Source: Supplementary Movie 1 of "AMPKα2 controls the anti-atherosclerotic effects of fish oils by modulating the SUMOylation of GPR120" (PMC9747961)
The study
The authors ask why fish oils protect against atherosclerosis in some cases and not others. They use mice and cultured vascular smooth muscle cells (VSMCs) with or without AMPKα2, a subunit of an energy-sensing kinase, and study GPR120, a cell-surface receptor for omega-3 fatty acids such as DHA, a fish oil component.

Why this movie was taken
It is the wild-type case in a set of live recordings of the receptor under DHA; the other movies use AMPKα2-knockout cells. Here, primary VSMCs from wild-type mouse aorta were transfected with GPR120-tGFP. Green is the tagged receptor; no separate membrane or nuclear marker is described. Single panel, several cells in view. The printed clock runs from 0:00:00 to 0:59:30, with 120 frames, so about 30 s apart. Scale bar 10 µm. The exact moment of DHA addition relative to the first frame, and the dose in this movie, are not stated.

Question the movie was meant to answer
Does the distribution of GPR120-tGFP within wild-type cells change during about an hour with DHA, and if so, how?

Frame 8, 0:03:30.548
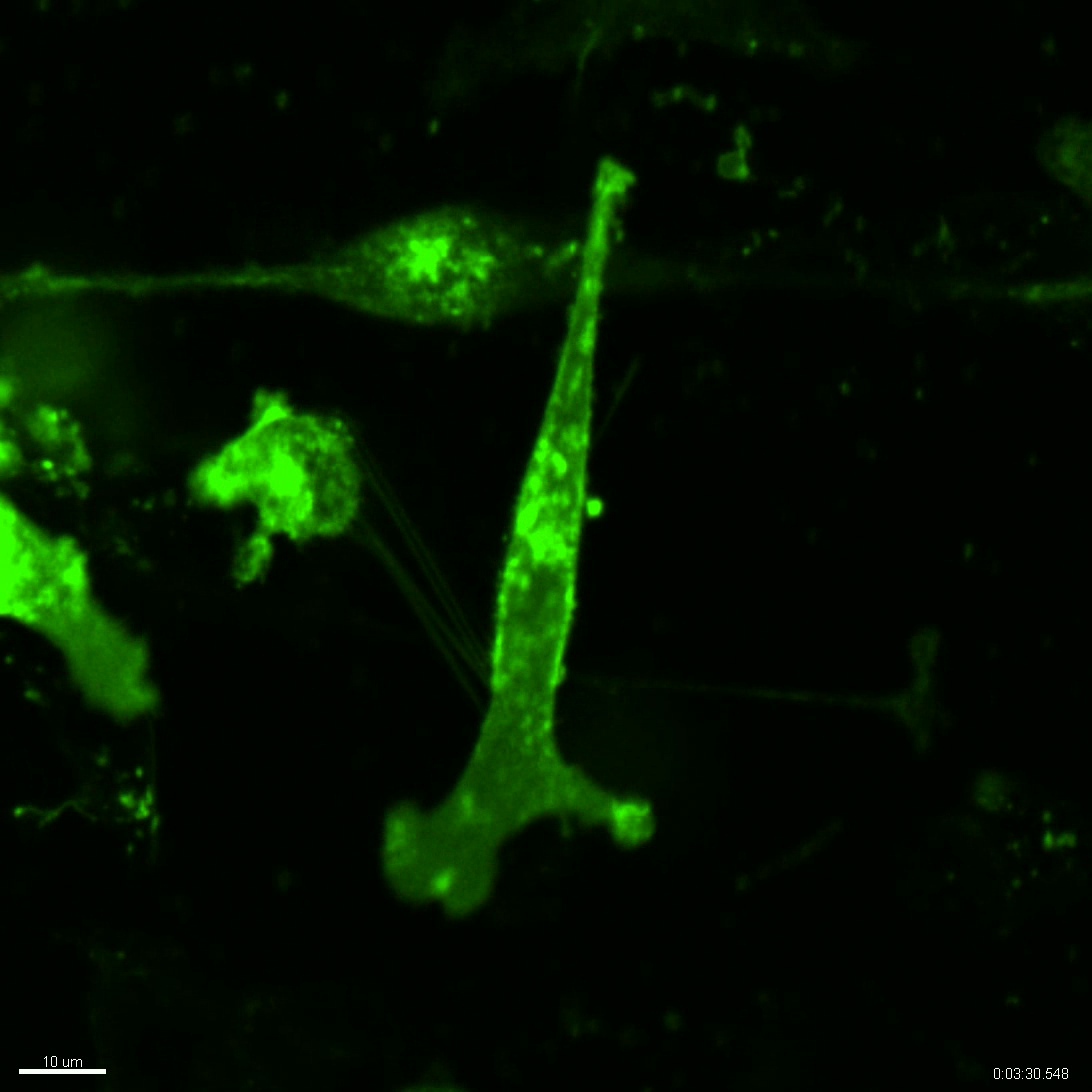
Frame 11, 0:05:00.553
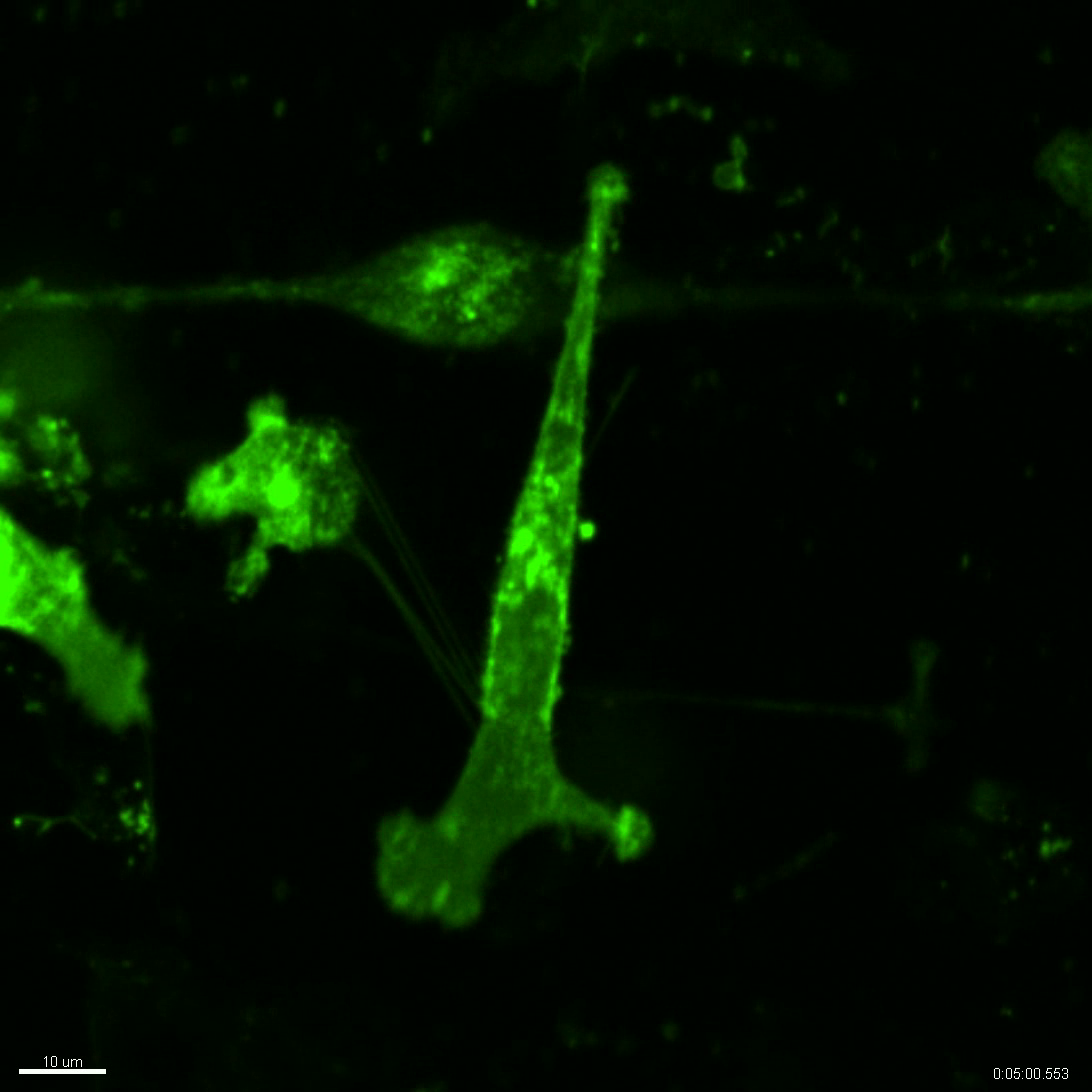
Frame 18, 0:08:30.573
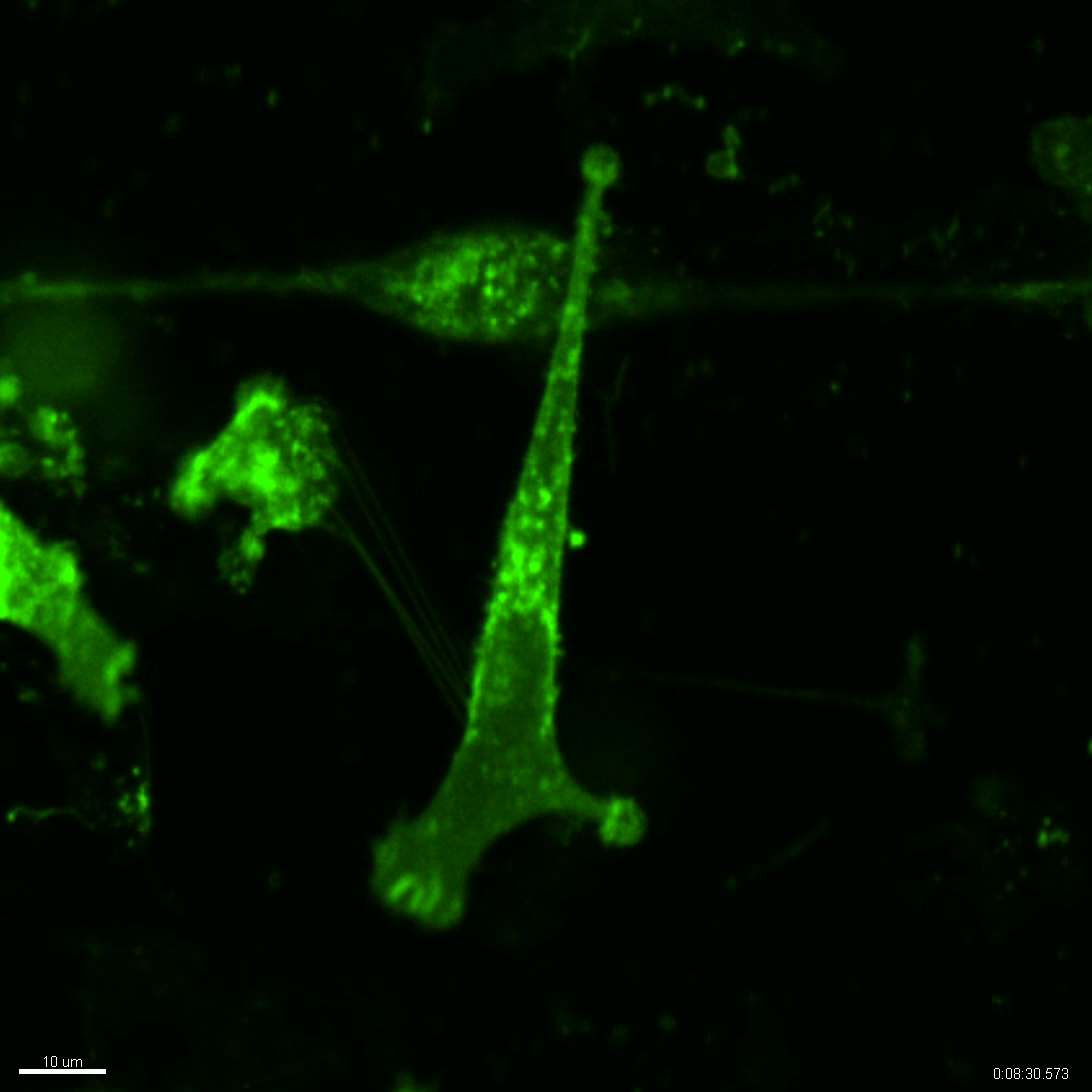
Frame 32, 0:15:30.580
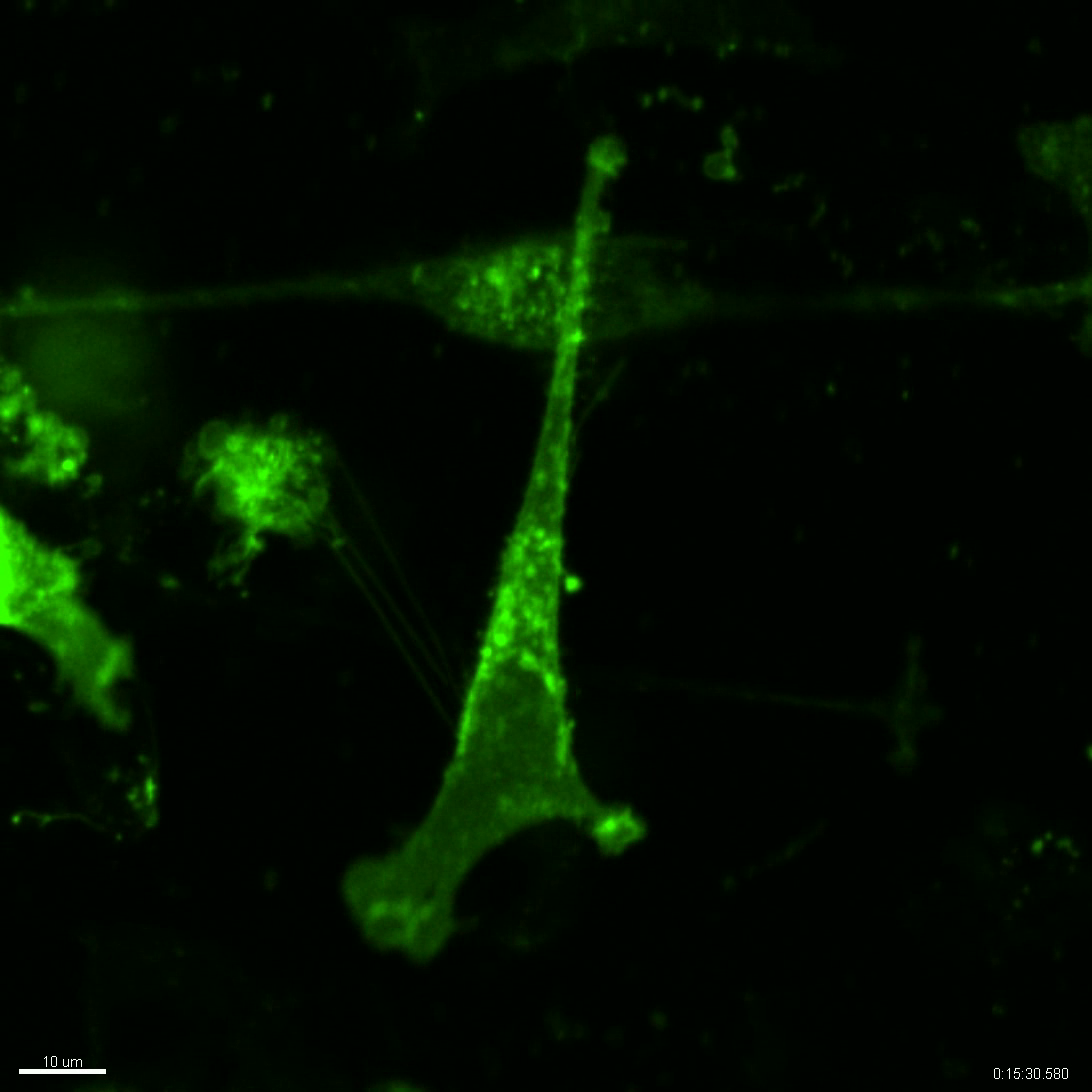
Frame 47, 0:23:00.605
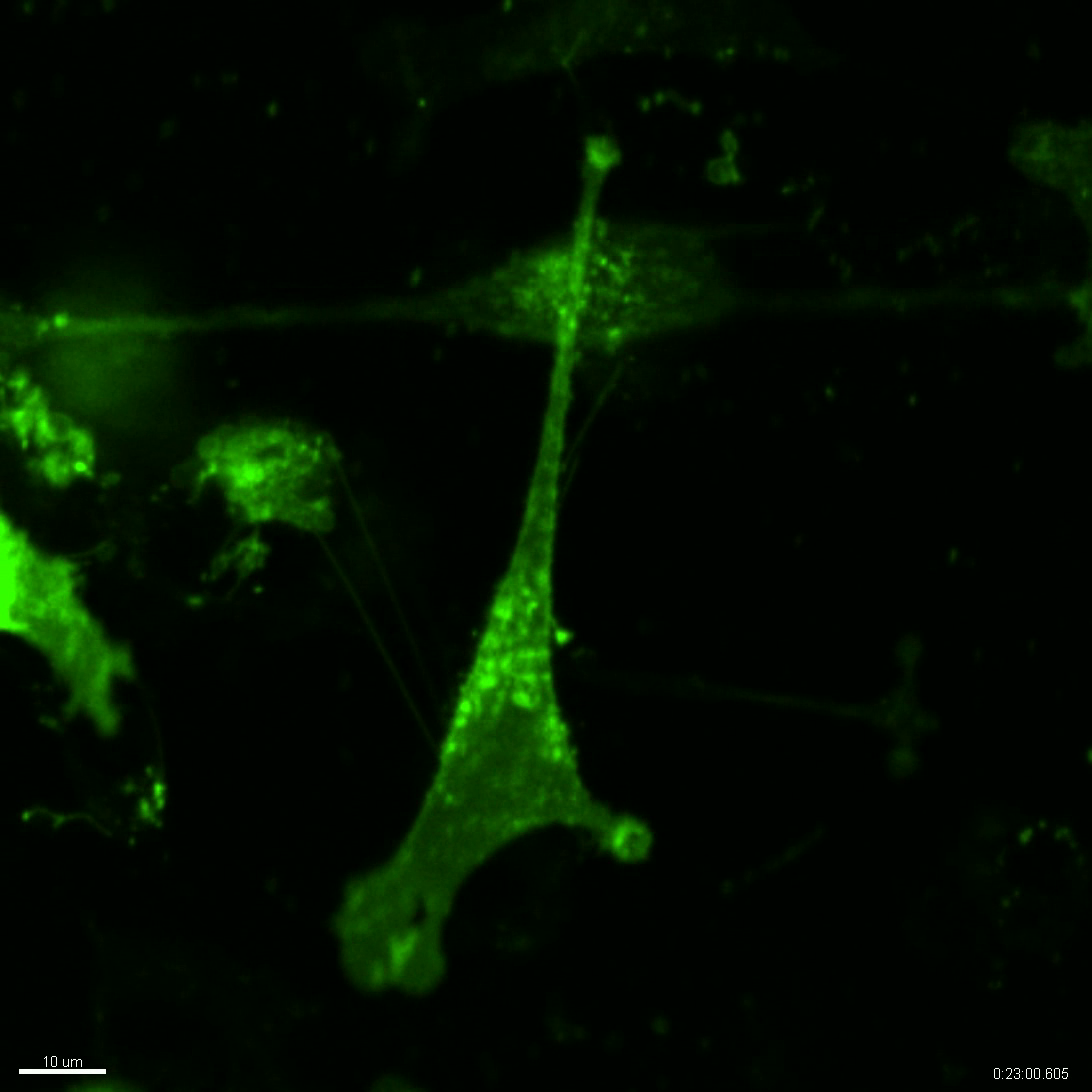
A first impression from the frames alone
Soma glides slowly along its own process, then springs back within about 90 s. The frames show the soma advancing for about 20 min and passing the central cell's process. From about 22:30 it falls back roughly 8 µm, fast at first and then slowing, while one leading strand is drawn into the soma. A fast, decaying return is expected of a viscoelastic body losing a tensioned anchor. Inference: the slow advance stored tension that was released when a leading adhesion failed. The cell ends near where it started, so this is a load-and-fail cycle of the soma between fixed ends rather than migration.

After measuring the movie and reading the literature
Cell body snaps back when leading strand lets go
In one spindle-shaped muscle cell, the body slid forward about 21 µm in 19 minutes, then one of its two leading strands disappeared and the body fell back about 15 µm, fast at first and then slowing, as a stretched soft body would.

What cannot be tested here comes first. There is no force, myosin or adhesion readout and no vehicle movie, and the event was seen once, in one cell. It was not seen in the other movies (0 of 3 testable, all knockout, sampled frames and two kymographs), so it says nothing about DHA or AMPKα2.

What is seen is clear. The upper spindle-shaped cell is strung between a long left process and two thin right strands. From frame 8 to 46 its soma slid right beneath a neighbour's process, 21 µm at about 1 µm/min. Between frames 46 and 47 the upper strand let go, and its stub was drawn into the soma. In that interval the soma reversed, falling back 4.4, 3.8, 1.6, 1.4 and 1.0 µm in successive 30 s steps, 15 µm in all, with a time constant of 1.4 min; a straight line fits ten times worse. The first reader's 8 µm is only the first minute. Texture matching is weak in the two fastest steps (about 0.4), but edge and centroid agree on sign and decay.

It is not a stage event: debris moved no more than 1 px in x, and displacement was graded. Soma, front edge and two beads on the surviving strand moved 106, 85, 53 and 19 px by frame 51, falling to zero near the right frame edge. That strand stretched by roughly a fifth. The left process also moved left, but several patches there were ambiguous.

Tension release with viscoelastic relaxation fits best (about 80%). That myosin supplied the tension, and that an adhesion failed rather than the strand, is inference. Several measurements qualify it. A faint sheet at the upper right withdrew for about 4 min before the snap, so the failure may follow a retreat of the front or of a neighbour. Soma area fell 8% and intensity rose 19%, which could be active contraction or a height change. And after a 2.5 min pause the soma slid another 10 µm left, ending 4 µm behind its start: this part is not recoil and looks like reversal.

The paper uses this movie for receptor relocation; Supplementary Fig. 4A shows one still and 4B membrane area, and no opened figure plots position. The kind of event is known. Slingshot migration (PMC6414652) stores energy in fibres and recoils on adhesion failure, and that paper cites recoil of fibroblasts on glass after tail detachment. What remains is a leading-side, backward case with the store apparently inside the cell.

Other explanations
1) Stage, focus or splice jump: seen against; debris is still in x and displacement is graded along the cell. <1%.
2) Active contraction of the rear as main cause: would have to coincide with strand loss, start at peak speed and decay. The soma area fall of about 8% and intensity rise of about 19% are compatible with it; no myosin or force readout. About 15%.
3) Collapse of the front or polarity reversal as the upstream cause: a faint sheet at the far upper right withdrew rightward, x 944 to 996 over frames 37-45 (about 1.5 µm/min), before the snap, and was gone by frame 49. It may be the strand's anchor or part of a neighbouring cell; this was not resolved. The later leftward slide fits reversal. Compatible with passive recoil as the fast step. About 35% as upstream cause (not exclusive of the main explanation).
4) Tug by the central cell's process crossing the soma: it does not shift at frames 46-48. <5%.
5) DHA effect: untestable; no vehicle movie and one event.

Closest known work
Nearest opened: PMC6414652 (passages read), 'slingshot migration'. Same: slow tension build-up, apparent adhesion failure, sudden recoil moving the cell body; cells with bidirectional extensions recoil in either direction. Differs: energy stored in deformable fibres, recoil speed reported as 45 µm/s, failure mostly at the trailing edge with forward movement. It describes Chen 1981 (J Cell Biol; not opened) as chick fibroblasts on rigid glass in which cytoskeletal tension was hypothesised to cause elastic recoil of the cell body on trailing-edge detachment; nearest in mechanism, but at the rear.
PMC9982589 (passages read): stick-slip on suspended fibres, trailing edge retracting 'in a slingshot manner', nucleus and body moving together.
Abstract only: PMC7153896, reversal on microlanes without a snap; PMC10881163, abrupt tail retractions in fibroblasts.
Left as new: only the particulars of one case - failure on the leading side, backward recoil with still debris, a 1.4 min relaxation and graded strain in the surviving strand.

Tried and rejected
The first debris-registration script failed on a library argument and was rewritten. The ridge-follower for strand beads jumped onto static debris at x 895 and was replaced by windowed peak tracking; after about frame 54 bead 1 reaches its window edge, so later values were not used. A bi-exponential gave no gain. Left-process patches at x 150, 210 and 260 gave ambiguous or non-monotonic matches and do not support a smooth gradient on that side. The sheet-edge detector locks onto debris after frame 45, so the edge is quoted only to frame 45. Segmented centroid and edges include the crossing process and are used only as a check on sign and decay. Searches for laser-cut and front-detachment recoil returned nothing close, which is weak evidence of absence.

